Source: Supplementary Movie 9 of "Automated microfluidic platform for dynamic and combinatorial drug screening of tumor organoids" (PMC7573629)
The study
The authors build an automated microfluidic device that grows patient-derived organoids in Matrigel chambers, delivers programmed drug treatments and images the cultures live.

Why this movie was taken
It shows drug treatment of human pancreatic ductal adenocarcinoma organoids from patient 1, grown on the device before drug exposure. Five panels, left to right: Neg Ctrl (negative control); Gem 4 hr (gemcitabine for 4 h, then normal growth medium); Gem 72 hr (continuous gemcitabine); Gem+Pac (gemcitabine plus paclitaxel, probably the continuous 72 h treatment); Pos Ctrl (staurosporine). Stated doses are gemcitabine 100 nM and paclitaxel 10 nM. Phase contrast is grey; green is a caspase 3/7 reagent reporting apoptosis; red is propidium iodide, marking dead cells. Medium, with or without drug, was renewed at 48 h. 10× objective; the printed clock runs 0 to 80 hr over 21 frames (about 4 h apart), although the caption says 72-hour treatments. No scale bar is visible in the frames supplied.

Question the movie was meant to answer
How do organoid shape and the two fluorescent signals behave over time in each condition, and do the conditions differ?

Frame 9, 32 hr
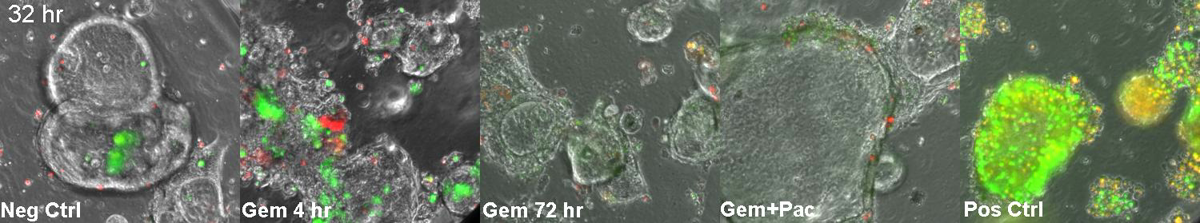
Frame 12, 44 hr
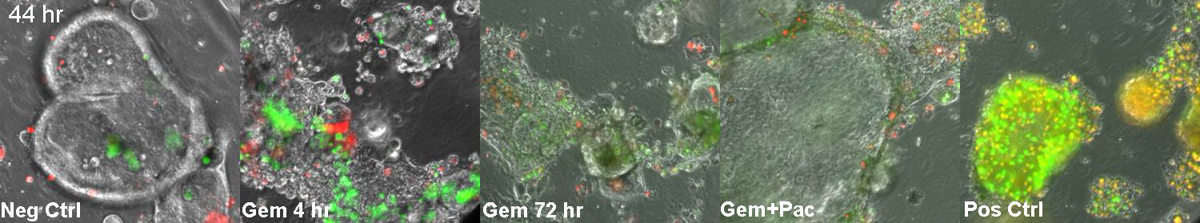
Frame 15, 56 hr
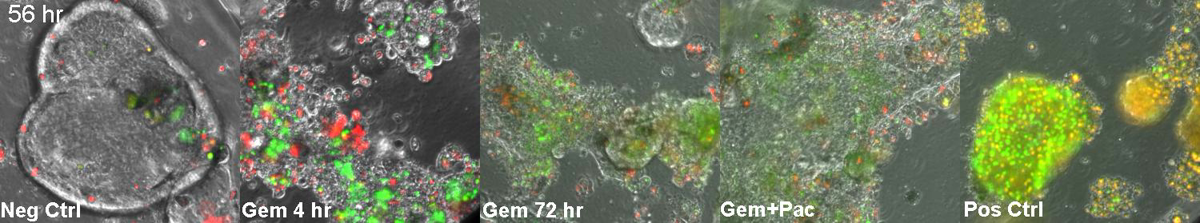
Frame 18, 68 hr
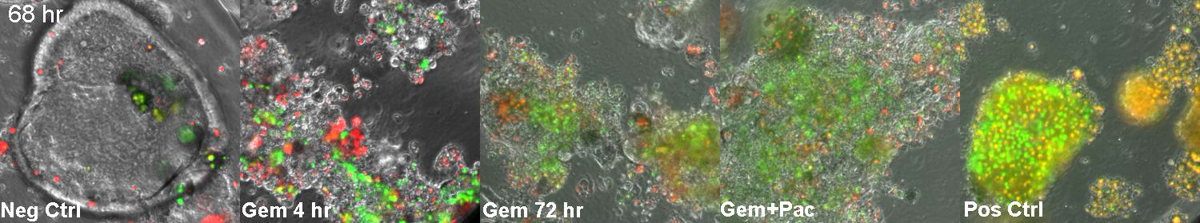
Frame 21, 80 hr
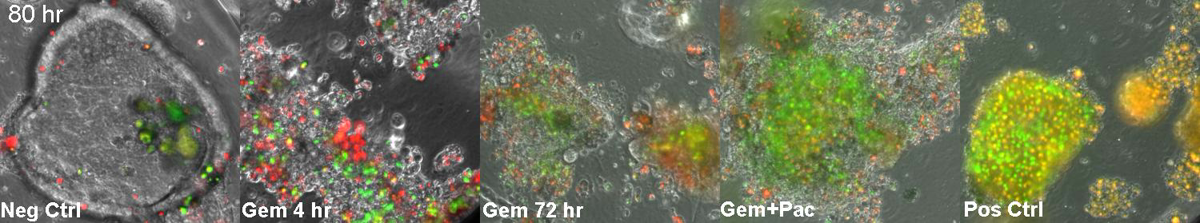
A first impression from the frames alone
Epithelial wall is lost hours before widespread caspase activity or membrane failure. Seen: the large organoid stops expanding by about 44 hr. Its rim is traceable at 48 hr and gone at 52 hr, leaving a grainy sheet. Caspase 3/7 signal is then only faint and patchy, and it strengthens mainly from 60 to 80 hr. Known: paclitaxel disturbs microtubules and mitosis, and loss of epithelial attachment can itself induce apoptosis. Inference: loss of tissue cohesion may be an early drug effect that adds to later killing, so a death-dye readout alone would score this organoid late. Reagent access or threshold could delay the caspase signal, although nearby cells do become labelled earlier.

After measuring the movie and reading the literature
Organoid wall fades before bright caspase staining
In one pancreatic tumour organoid given gemcitabine plus paclitaxel, the outline disappears about 8 hours before most of the tissue stains for apoptosis, but parts of the wall are already weakly stained, and the movie cannot tell a separate loss of tissue cohesion from ordinary cell death seen late by the dye.

The question is whether a Gem+Pac organoid loses its epithelial wall before it undergoes apoptosis. The tests that would decide it, caspase inhibition and a cell-resolved sensor in the wall, cannot be run here, and the closest available test gave a mixed answer.

The visible sequence holds in 1 of 1 large Gem+Pac organoid. The cyst enlarges until 44 h (tracked radius 61 to 117 px) and stops. Its rim is measurable at 48 h (edge contrast 3.1) and at noise by 52 h (0.7), leaving a granular sheet. Green covers 35% of the panel at 52 h, 52% at 60 h and 66% at 68 h, so majority labelling lags final rim loss by about two frames. The multi-cavity neighbour does not clearly repeat this; it labels about as early as it loses structure.

'Before caspase activity' is not established. Interior green is climbing by 44-48 h, and wall green exceeds interior green by about 8 counts from 28 h, with no such excess at 0-8 h. Against this, the band just outside the rim is as green on average; only 20-34% of the rim at 28-44 h, and 51% at 48 h, is greener than both sides. Much of the early rim signal may therefore be adhering debris, and a wall that is mostly unlabelled at 44 h is not excluded.

Comparisons make the order undiagnostic. One staurosporine organoid shrinks 13% by 4 h with 2% of it green and is mostly green by 12 h, though it keeps its outline. One cyst in gemcitabine alone deforms at about 32 h and its window is mostly green by 48 h, and paclitaxel alone leaves rims at 72 h in Fig. 3b. One untreated organoid keeps its wall through the 48 h medium renewal, but dye steps in several panels coincide with renewal. An untreated patient 1 cyst can collapse and recover.

My reading, inferred, is one apoptotic course that phase contrast shows before accumulating dyes do (about 60%). An independent early effect on cohesion stays possible (about 10%).

The paper pictures this organoid at 48 and 72 h and plots integrated caspase signal; Fig. 5 has no Gem+Pac row. The passages read do not discuss order. Growth then structural change with rising propidium iodide is published for gemcitabine-treated pancreatic organoids (PMC9645660). What remains new is a single organoid's order of events, of low interest.

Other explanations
1. Dye access, threshold and medium renewal as the main cause of the lag (about 15%; probably contributes). FOR: medium is renewed in all groups at 48 h, the interval of the signal step; Neg Ctrl red mean steps 1.0 to 1.6 at 44-48 h and Gem 4 hr red 5.7 to 9.2 at 48-52 h; propidium iodide stays out of the lumen of intact mouse gut organoids (PMC9079111). AGAINST: the staurosporine organoid is 83% labelled by 12 h; lumenal debris in Neg Ctrl is labelled behind an intact wall, which also survives renewal.
2. Mechanical cyst rupture, dye following (about 10%). FOR: an untreated patient 1 cyst in Movie 6 collapses between frames 132 and 133 (paired area 66,439 to 50,276 px in one 2 h step) and regrows; Neg Ctrl area dips from 34,799 to 32,150 px at 20-24 h and recovers. AGAINST: no abrupt shrinkage at 52 h in Gem+Pac; in the untreated collapse the rim thickens rather than vanishes.
3. Early caspase-independent loss of cohesion, the reader's idea (about 10%). FOR: rim loss leads majority labelling by about 8 h in 1 of 1; wall-specific green covers only 20-34% of the rim at 28-44 h. AGAINST: similar order in gemcitabine alone; interior green rising before loss; paclitaxel alone leaves rims at 72 h in Fig. 3b. Not excluded: no inhibitor arm.
4. Focus or overlap, with the sheet across the rim or out of focus (about 5%). FOR: rim contrast flips bright to dark at 24-32 h. AGAINST: the granular texture is sharp and fixed debris stays visible at 52-60 h.

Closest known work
Nearest: PMC9645660 (OrganoID; opened by word search). PDAC organoids in gemcitabine 3-1000 nM, imaged every 4 h for 72 h with propidium iodide; area rises for the first hours then falls while PI rises, and circularity and solidity fall with dose. Same: tumour type, drug, interval, growth then structural change beside a death dye. Left as new here: only the order of rim loss and majority caspase labelling under Gem+Pac, in one organoid.
PMC10060271 (OrBITS; opened by word search): brightfield tracking plus caspase 3/7 reagent; z-VAD partly inhibits cisplatin-induced caspase activity and death, an effect nullified at 72 h. Same: the kind of test needed here. Differs: lung organoids, cisplatin.
PMC10709344 (opened by word search): gemcitabine-paclitaxel on PDAC organoids, single-organoid brightfield features; no caspase-versus-wall order in the passages read.
PMC9079111 (opened by word search): PI enters the organoid lumen on junction disruption or cell death; mouse gut.
PMC6801678 (abstract only): concerns fragmentation of tricellulin, a cell-junction protein, in staurosporine- or camptothecin-induced apoptosis.
PMC4014501 (abstract only): morphological drug responses in 3D culture.
No paper found states this exact order for Gem+Pac; searches covered titles and abstracts only.

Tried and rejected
Tests the claim needs: (i) rim loss timed against bulk signal, run, supports the order; (ii) wall signal against both sides of the wall, run, mixed: only part of the rim is specifically labelled; (iii) other conditions, run, one organoid each; (iv) caspase inhibition, junction markers, faster sampling, replicate organoids, cannot be run on this material.
The blend-corrected wall contrast gave false positives at 4-8 h and was replaced by the raw two-sided test, whose 0-8 h values are not positive. Post-52 h radii were discarded. Medium renewal as sufficient cause of wall loss is disfavoured by 1 Neg Ctrl organoid that keeps its wall. Spontaneous collapse exists in untreated Movie 6 but looks different and recovers. Stage shift: debris patch moves up to 3.9 px at 48-52 h and 0.3 px or less at 52-60 h.

